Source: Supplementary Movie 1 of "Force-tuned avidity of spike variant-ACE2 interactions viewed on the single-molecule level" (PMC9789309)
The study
The authors use high-speed atomic force microscopy (AFM), single-molecule force measurements and simulations to study the SARS-CoV-2 Spike trimer and its binding to the receptor ACE2.

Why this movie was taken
It is part of the basic description of Spike without ACE2. One purified, soluble, prefusion-stabilised Spike ectodomain trimer (Wuhan-Hu-1 reference strain, made in HEK cells) lies sideways on mica in buffer. There is no fluorescence: the AFM tip scans the surface, and brighter colour should mean greater height. Left: AFM image. Right: the same image with hand-tracked points and their paths building up over time. The paper tracked three receptor-binding domains (RBDs), the stalk and the central domain. No colour key is given for the movie; from the paper's figure, red, green and blue are probably the RBDs, magenta the stalk and cyan the centre. 154 ms per frame, 0 to 52.822 s on the printed clock. Scale bar 20 nm.

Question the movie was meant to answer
Do the RBDs and stalk of a single Spike trimer change position over time, and if so how far, how fast and in what pattern?

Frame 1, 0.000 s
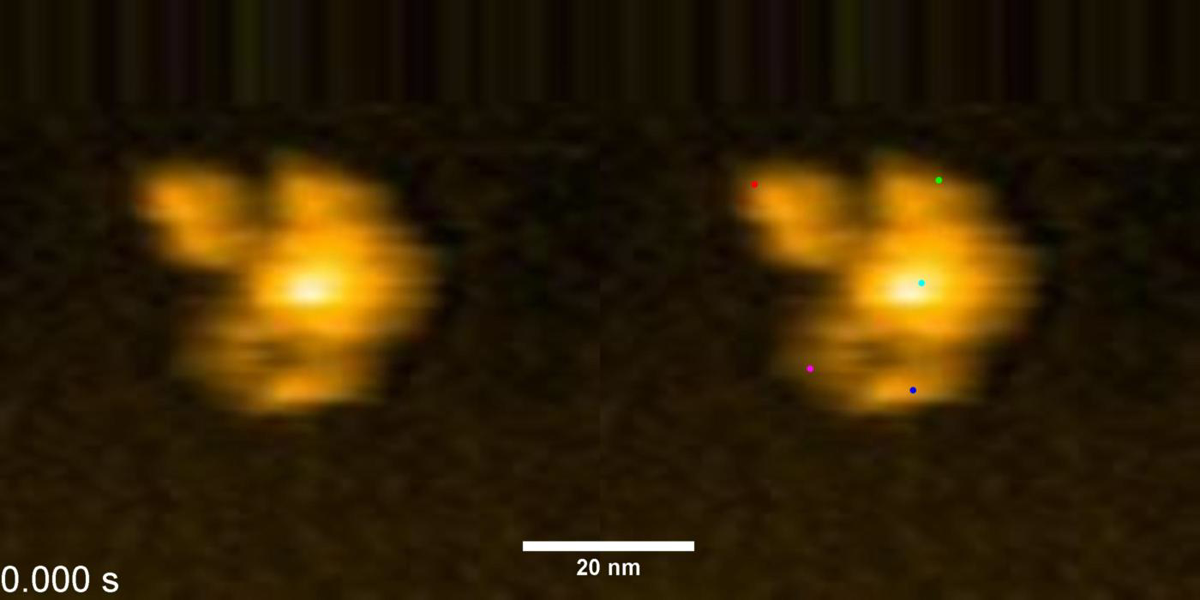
The Spike trimer is the machine SARS-CoV-2 uses to enter cells. Each of its three subunits has an S1 part, which carries the receptor-binding domain (RBD), and an S2 part, which forms the central fusion core and continues into the stalk. From structural work, each RBD swings on a hinge between "down", with its ACE2-binding surface partly buried, and "up", where it can grip the receptor. Flexible stalk hinges are thought to help Spike search the host surface (PMC7665311). Here stabilising changes hold the trimer prefusion and no ACE2 is present, so any movement should be thermal, modified by contact with mica and the tip.

The trimer lies on its side in an open, spread arrangement: a tall central domain with lower lobes around it. Two presumed RBD points, which I will call the neighbouring RBD and the far lobe, lie about 12 nm from the central point on opposite sides. The first RBD, marked at the outer edge of a lobe joined to the core only by a narrow neck, lies about 23 nm away, between its neighbour and the presumed stalk. That is a long reach for an RBD hinge alone: RBDs sit only about 5 nm from the trimer's centre in cryo-EM up states, but their tips average about 20 nm on mica (PMC13528683). Tip broadening or loosening of S1 on mica may contribute. The presumed stalk is low and streaked, perhaps because it moves during the scan. One frame cannot show motion or assign up and down states; the tracks will test how far and how fast each part moves.

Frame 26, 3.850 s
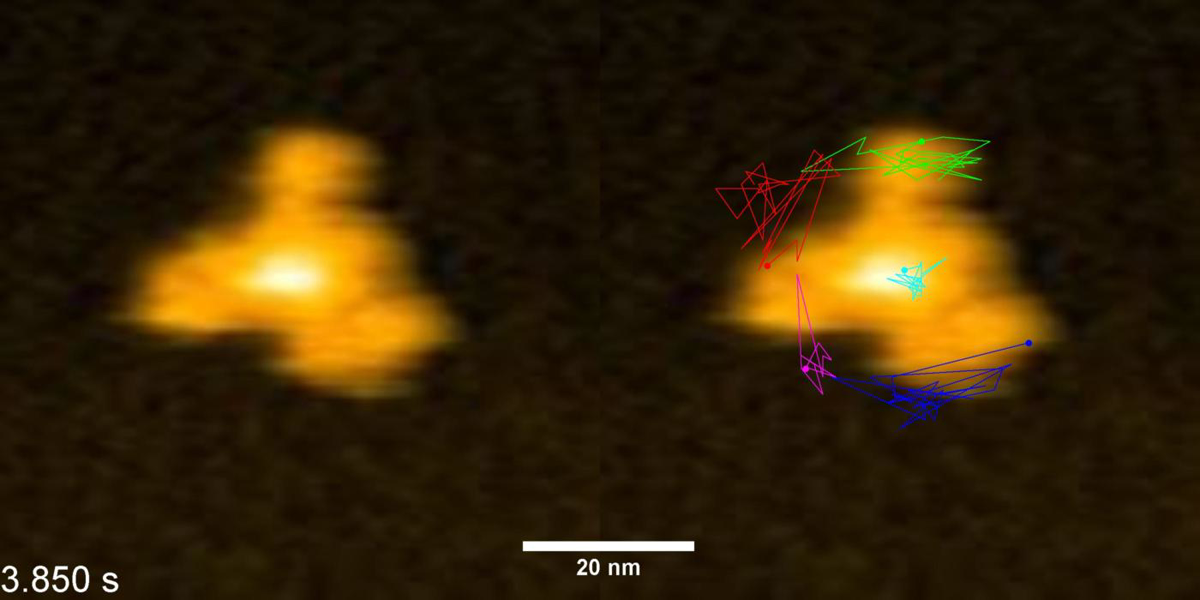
Spike's presumed RBD lobes are exploring space around a steadier core, as expected of flexible, tethered domains driven by thermal motion. The central point stays within about 7 nm, while the outer points range over roughly 16 to 24 nm, so drift of the whole trimer cannot explain most of their travel. The first RBD goes from its narrow-necked reach to a broad junction with the core, its mark shortening from about 23 to 16 nm; it drew in to about 19 nm at 1.540 s, stretched to about 23 nm at 1.848 s and folded to about 16 nm by 2.310 s, which favours a reversible tether over detachment. The far lobe, on the core's other side, swings sideways and back, probably limited by sticking to mica and by pushes from the tip. Some steps exceed 10 nm, so the fastest motion is probably undersampled.

The presumed stalk's mark hardly moves apart from a brief 12 nm excursion at 2.310 s. This is weak evidence for stiffness, because the mark often sits on bare mica, including now. The stalk may be too low or mobile to image, or it may overlap the neighbouring lobe.

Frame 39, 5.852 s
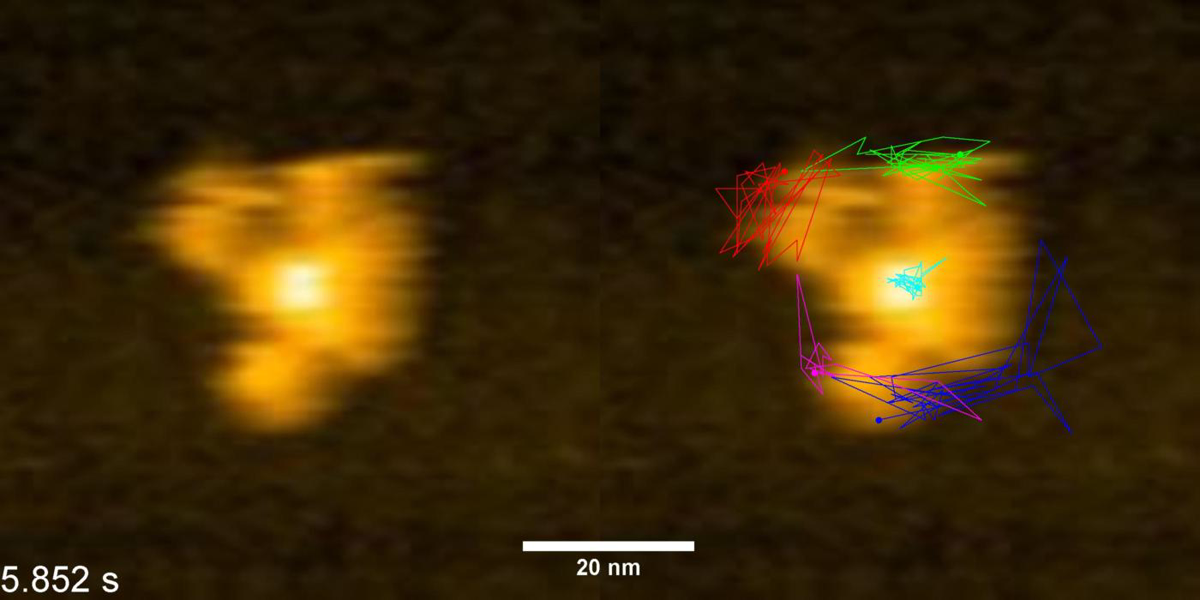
The far lobe now makes its largest excursions, while the core hardly shifts, so Spike is rearranging its outer parts rather than turning as a whole. By 4.466 s the lobe is a rounded body about 26 nm from the central point, barely joined to it; by 4.928 s it is back at about 17 nm in broad contact. That return strengthens the case for a tether. The reach is too long for a simple up-down RBD swing, so more of S1 may be loosened on mica.

By 5.544 s its marker lies beside the core, at 5.698 s on an arm part of the way round, and at 5.852 s on a lobe about 120° from where it was. Passing through an intermediate position favours one fast swing, though a swap of identity with the stalk, whose marker now touches the same lobe, remains possible. The stalk marker has also travelled about 20 nm, so its earlier small spread no longer holds.

The other two presumed RBDs keep to their own sectors, separating and rejoining at their edges. Streaks along the scan lines suggest movement within a frame, perhaps helped by the tip.

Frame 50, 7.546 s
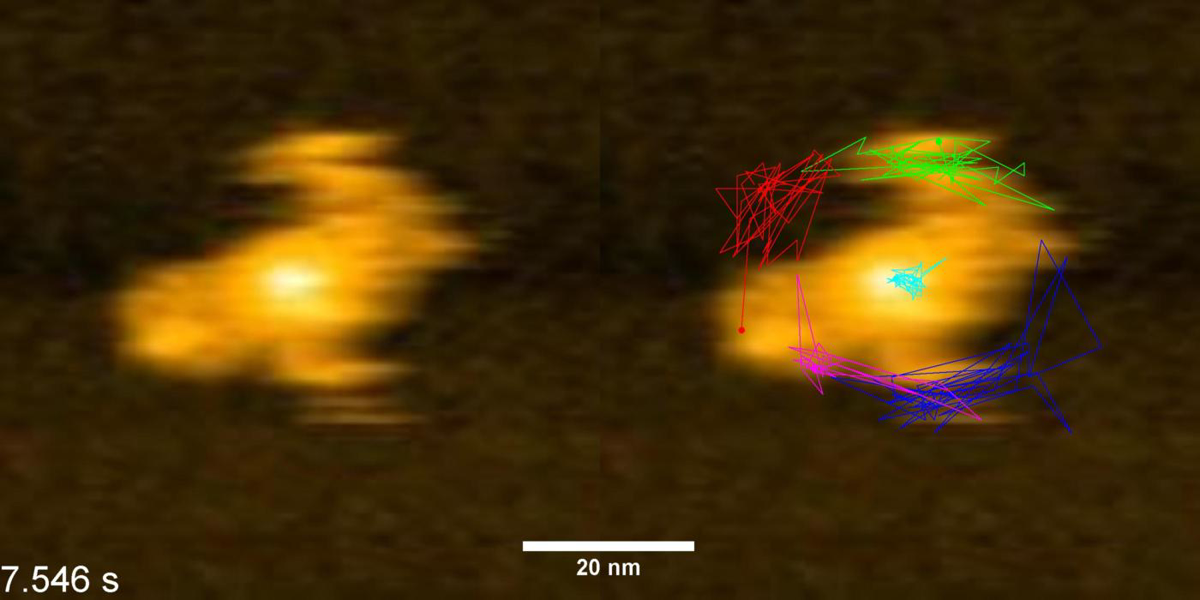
Spike is now moving all its outer parts around a core that barely shifts, and the two presumed RBDs that had kept to their own sectors no longer do. The neighbouring RBD swept about 20 nm from beside the first RBD (6.930 s) to the far side (7.238 s), then returned partway. Its thin streaks along the scan lines suggest a loosely held domain moving within a frame, perhaps pushed by the tip.

The first RBD held its sector until 7.392 s, but now its marker lies roughly 40° round, about 19 nm from the core, on a large lobe in the presumed stalk's sector. It may have broken a weak mica contact and swung onto the stalk in a single frame; a swap of identity is also possible.

By 6.622 s the far lobe and presumed stalk are seen as separate lobes, so both exist, although which was which earlier stays unsettled. The far lobe's mark wanders between about 13 and 19 nm without the lobe detaching, again as a tether would allow; now only streaks remain there.

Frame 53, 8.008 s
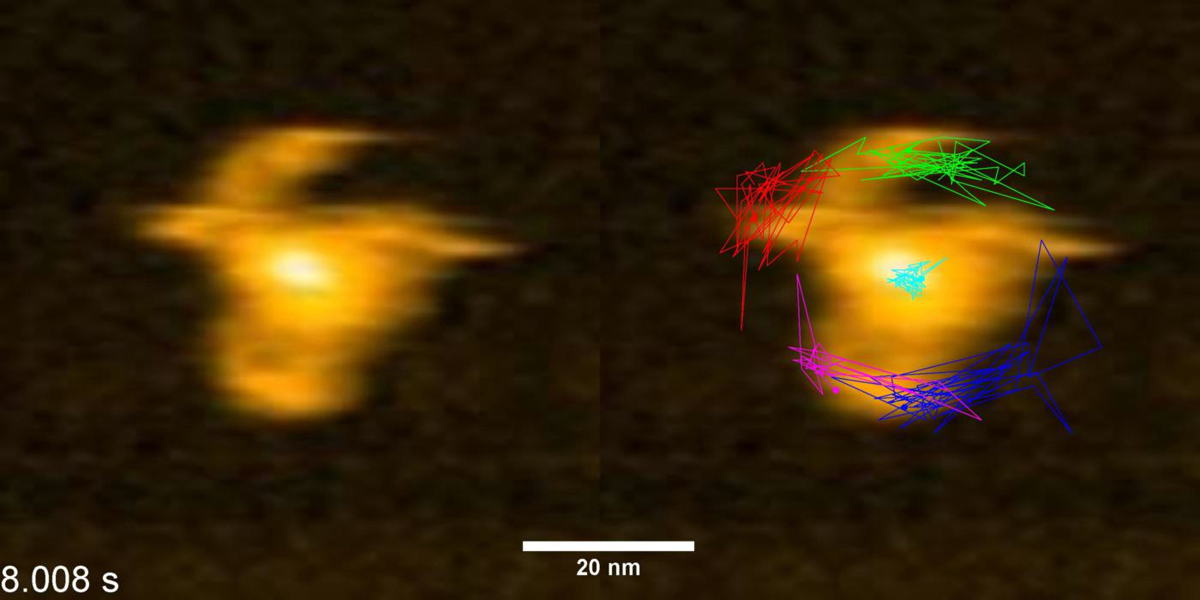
Spike's displaced RBD is back in its own sector, so the excursion around the core was brief and reversible. By 7.700 s its marker sits on a finger-like lobe about 13 nm from its last position, and by 7.854 s on a rounded body about 21 nm from the central point. Either a flexible tether let it swing out and back within a frame or two, or the lobe at 7.546 s was really the stalk while the RBD moved too fast to image.

The neighbouring presumed RBD returns about 13 nm from the far side. It now forms a curved arm whose base merges with the first RBD's streaked lobe, so their boundary is unclear. Opposite, the far lobe and presumed stalk merge into one lobe about 14 nm from the core, both markers on it. An unmarked streak reaches about 25 nm on the far side, perhaps a loose domain caught mid-scan or dragged by the tip. The core peak shifts only 2–3 nm, so Spike is still flexing rather than rolling.

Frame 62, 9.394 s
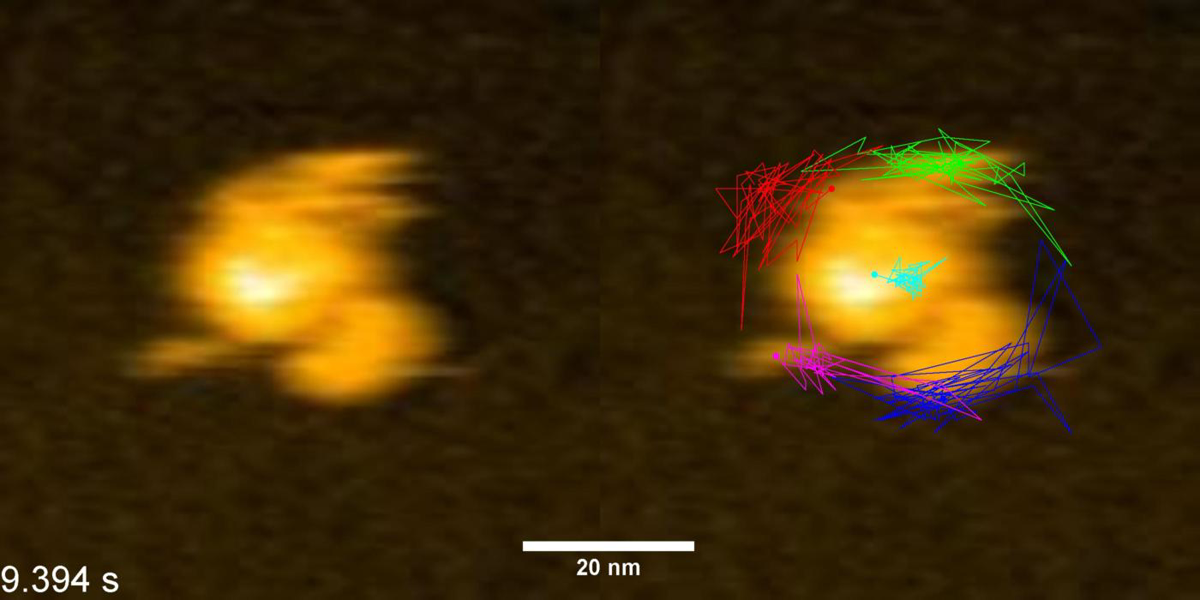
Spike's first RBD folds back against the core, and its core now moves more than in recent frames. At 8.316 s that RBD reaches about 22 nm as a tapering arm; by 8.470 s it is a broad shoulder. It crosses into its neighbour's sector by 8.932 s and is back by 9.240 s, now about 11 nm from the central point. This again suggests a reversible tether. The neighbouring RBD stays streaked, and its track shows a brief swing toward the far lobe's side and back, so contact with mica or the tip probably limits it only loosely.

Opposite, the presumed stalk repeatedly appears as a thin, low arm separate from the far lobe, supporting two distinct parts in this interval.

In the last frame the core peak moves about 5 nm away from the far lobe, which rounds up behind a clear groove. The lobe does not follow, so this is internal bending or tilting, or the folded RBD raising one side of the core, rather than simple drift.

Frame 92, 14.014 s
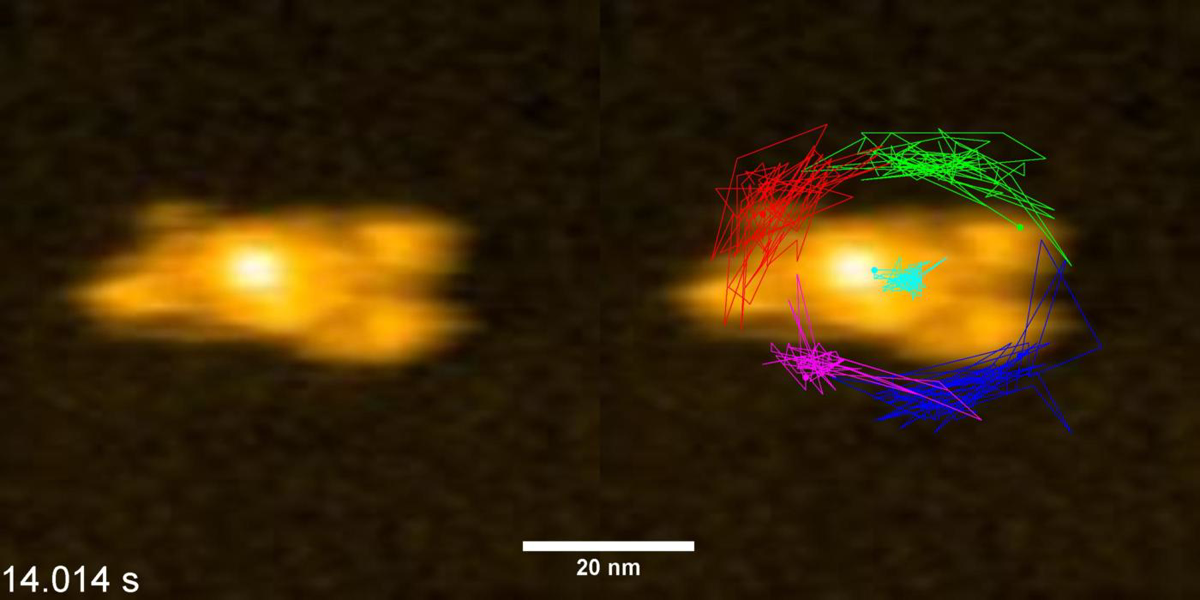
Spike keeps flexing around its core, and each presumed RBD still favours its own sector, though all three stray from it. The first RBD swings toward the stalk by 10.934 s and is a short finger back in its sector at 12.474 s. It then makes its widest sweep so far: a streak about 20 nm out beside its neighbour at 13.244 s, a rounded body about 25 nm out one frame later, and a streak on the stalk's side by 13.860 s, nearly 90° round in 0.6 s. The neighbour nearly separates from the core at 10.934 s, then rejoins, as a tether allows. It now sits beside the far lobe, about 18 nm from the central point. The far lobe fades to streaks and re-forms, probably moving faster than the scan.

The core's shift at 9.394 s was reversible: its peak moved back about 6–7 nm by 10.934 s and has now returned, more like rocking than drift.

An unmarked arm now reaches about 20 nm between the first RBD's and stalk's sectors. It could be either part, since the RBD marker sits on a faint flap and the stalk's on nearly bare mica, so the compact stalk track may understate its motion.

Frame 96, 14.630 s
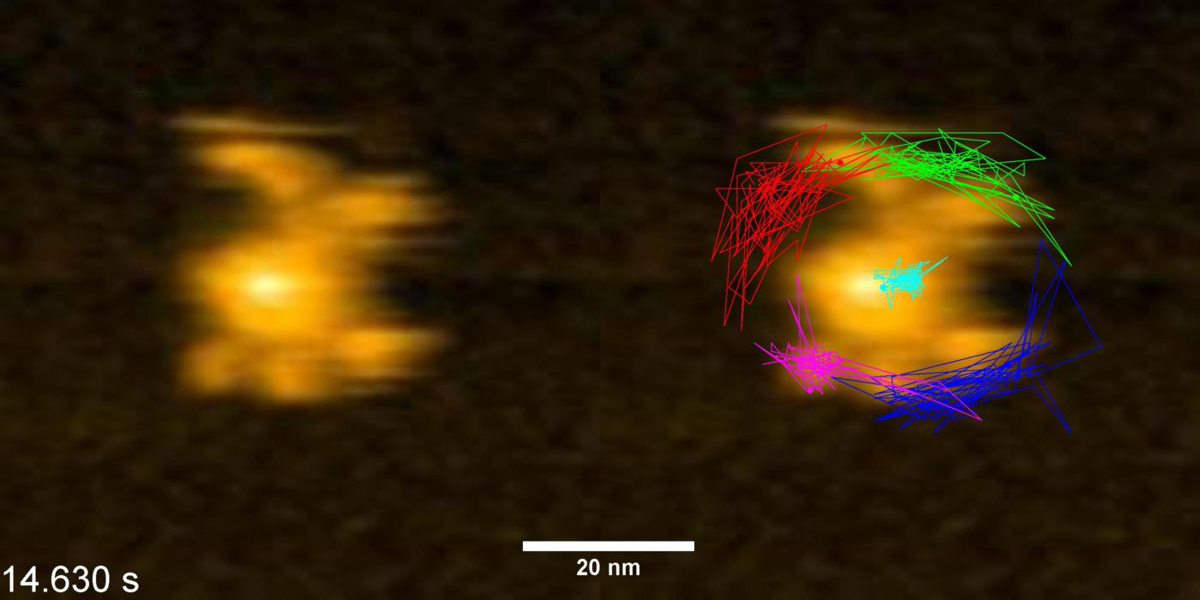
Spike's first RBD now moves faster than the scan can follow. AFM builds each image line by line, and at 14.168 and 14.476 s this domain's side breaks into separate bands and arms, out to about 20 nm or more. One domain sampled at several positions within a frame explains this more simply than extra parts. Between these frames it folds into the body, and now it re-forms as a curved arm about 15 nm from the central point. So it returns each time, still tethered.

The neighbouring RBD's marker sits on almost bare mica at 14.476 s, so its path here is partly guesswork. Its streaked lobe now shares a base with the first RBD.

The far lobe merges with the core, then extends again as the core rocks 3–4 nm and back. The presumed stalk streaks briefly outward, then stays in its sector as a small, separate knob for three frames. Unlike several earlier positions, these marks rest on protein, giving better support for a stalk that moves less, at least briefly.

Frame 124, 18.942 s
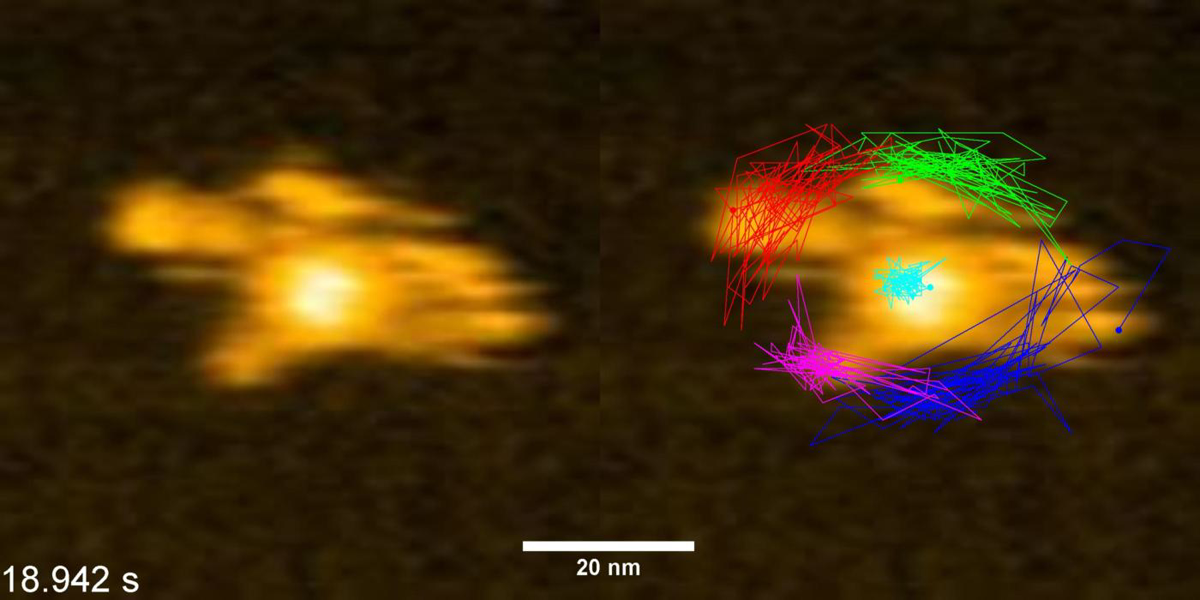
Spike's far lobe now makes its widest swing yet and nearly comes away from the core, while the first RBD completes another fold-and-stretch cycle. At 15.400 s the far lobe's marker is about 20 nm out in the stalk's sector; by 17.710 s it is about 27 nm out some 120° round, and at 18.172 s on a rounded lobe there behind a clear groove. At 18.788 s the lobe is a rounded body centred about 25 nm from the core, cut off by a dark gap, with its mark about 30 nm out. One frame later it is streaked and linked again, about 23 nm out beside the neighbouring RBD's sector. A long, loose tether, too thin or mobile to image when stretched, could allow this, but a swap of identity with that neighbour is possible.

The first RBD folds against the core at 17.556 s, breaks into bands at 18.172 s, and is a rounded body at 18.788 s and again now, about 25 nm out, perhaps held briefly by mica.

The presumed stalk is a thin arm at 17.556 s and again now, with only a short knob under the core between them. It probably pivots too, so its restraint is only relative. The core peak has shifted about 6 nm toward the far lobe's side, within its earlier rocking range.

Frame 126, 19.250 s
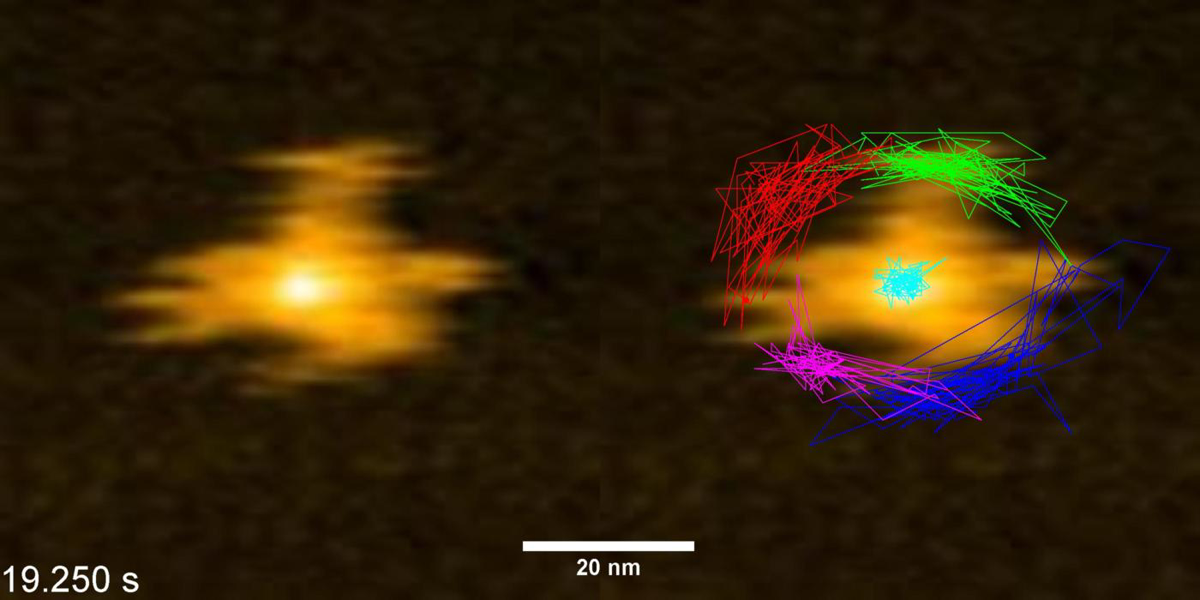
Spike's first RBD has let go of its brief resting place, so any grip on mica was weak. Its rounded body disappears within one frame, and by 19.096 s a streaked arm lies level with the core. The RBD's marker is now about 10 nm from its last position, toward the stalk's sector and roughly 18 nm from the central point, so it swung sideways and drew in without detaching.

The far lobe's wide swing also looks reversible. At 19.096 s its marker sits on a knob about 26 nm out; now a broad lobe has re-formed against the core in its usual sector. A thin arm still points toward the neighbouring RBD's sector, so an identity swap remains possible. That neighbour now forms a narrow stem with a streaked tip, as a mobile domain on a thin tether might.

The presumed stalk's knob vanishes after 19.096 s, leaving faint streaks; it may be moving too fast to image or form the lower prong beside the first RBD. The core peak moves back only 2–3 nm.

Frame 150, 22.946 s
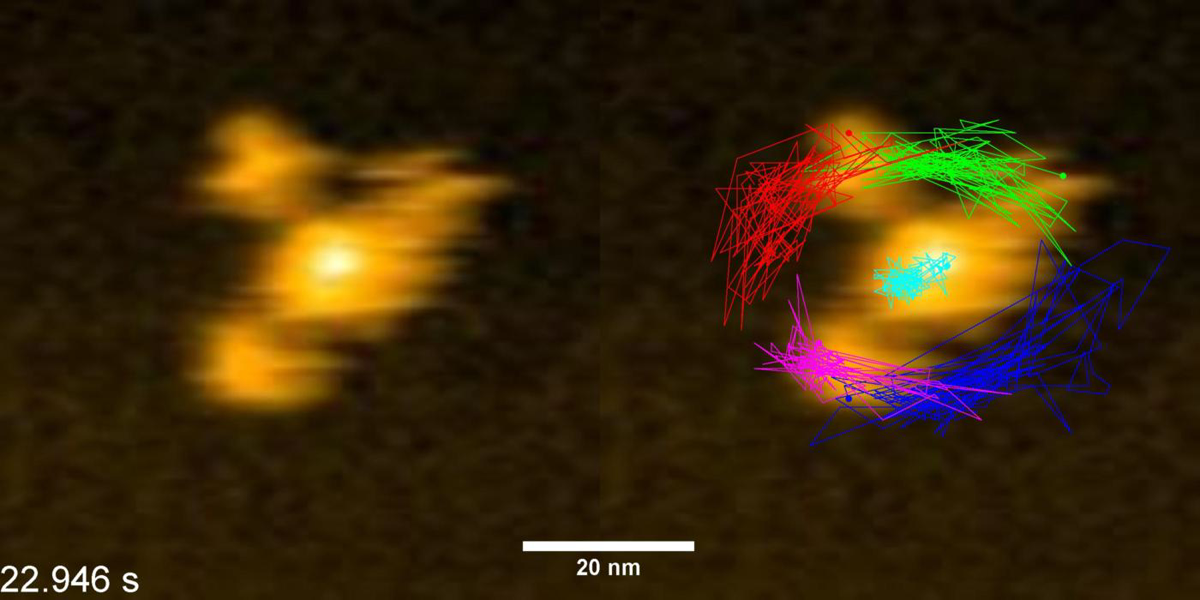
Spike's first RBD stays put longer than before while its far lobe keeps sweeping round the core. From 19.866 to 21.714 s that RBD is sampled as a similar rounded lobe centred about 15 nm from the core, probably slowed by weak mica contact, though an overlapping stalk could thicken it. By 22.330 s its side is streaked and curves toward the neighbouring RBD; now it is a lobe roughly 14 nm from its resting site, near the neighbour's usual sector.

The far lobe swings outward at 20.482 s, centred about 20 nm from the core with only a faint link, then appears as a pointed arm and later a knob behind a groove. It rejoins the core between excursions, supporting a flexible tether.

The presumed stalk is marked on streaks in the far lobe's sector at 21.098 s, so it too roams. Now both markers share one lobe, leaving their identities uncertain. The core rocks by 3–5 nm, while the neighbour alternates between streaks and a compact knob.

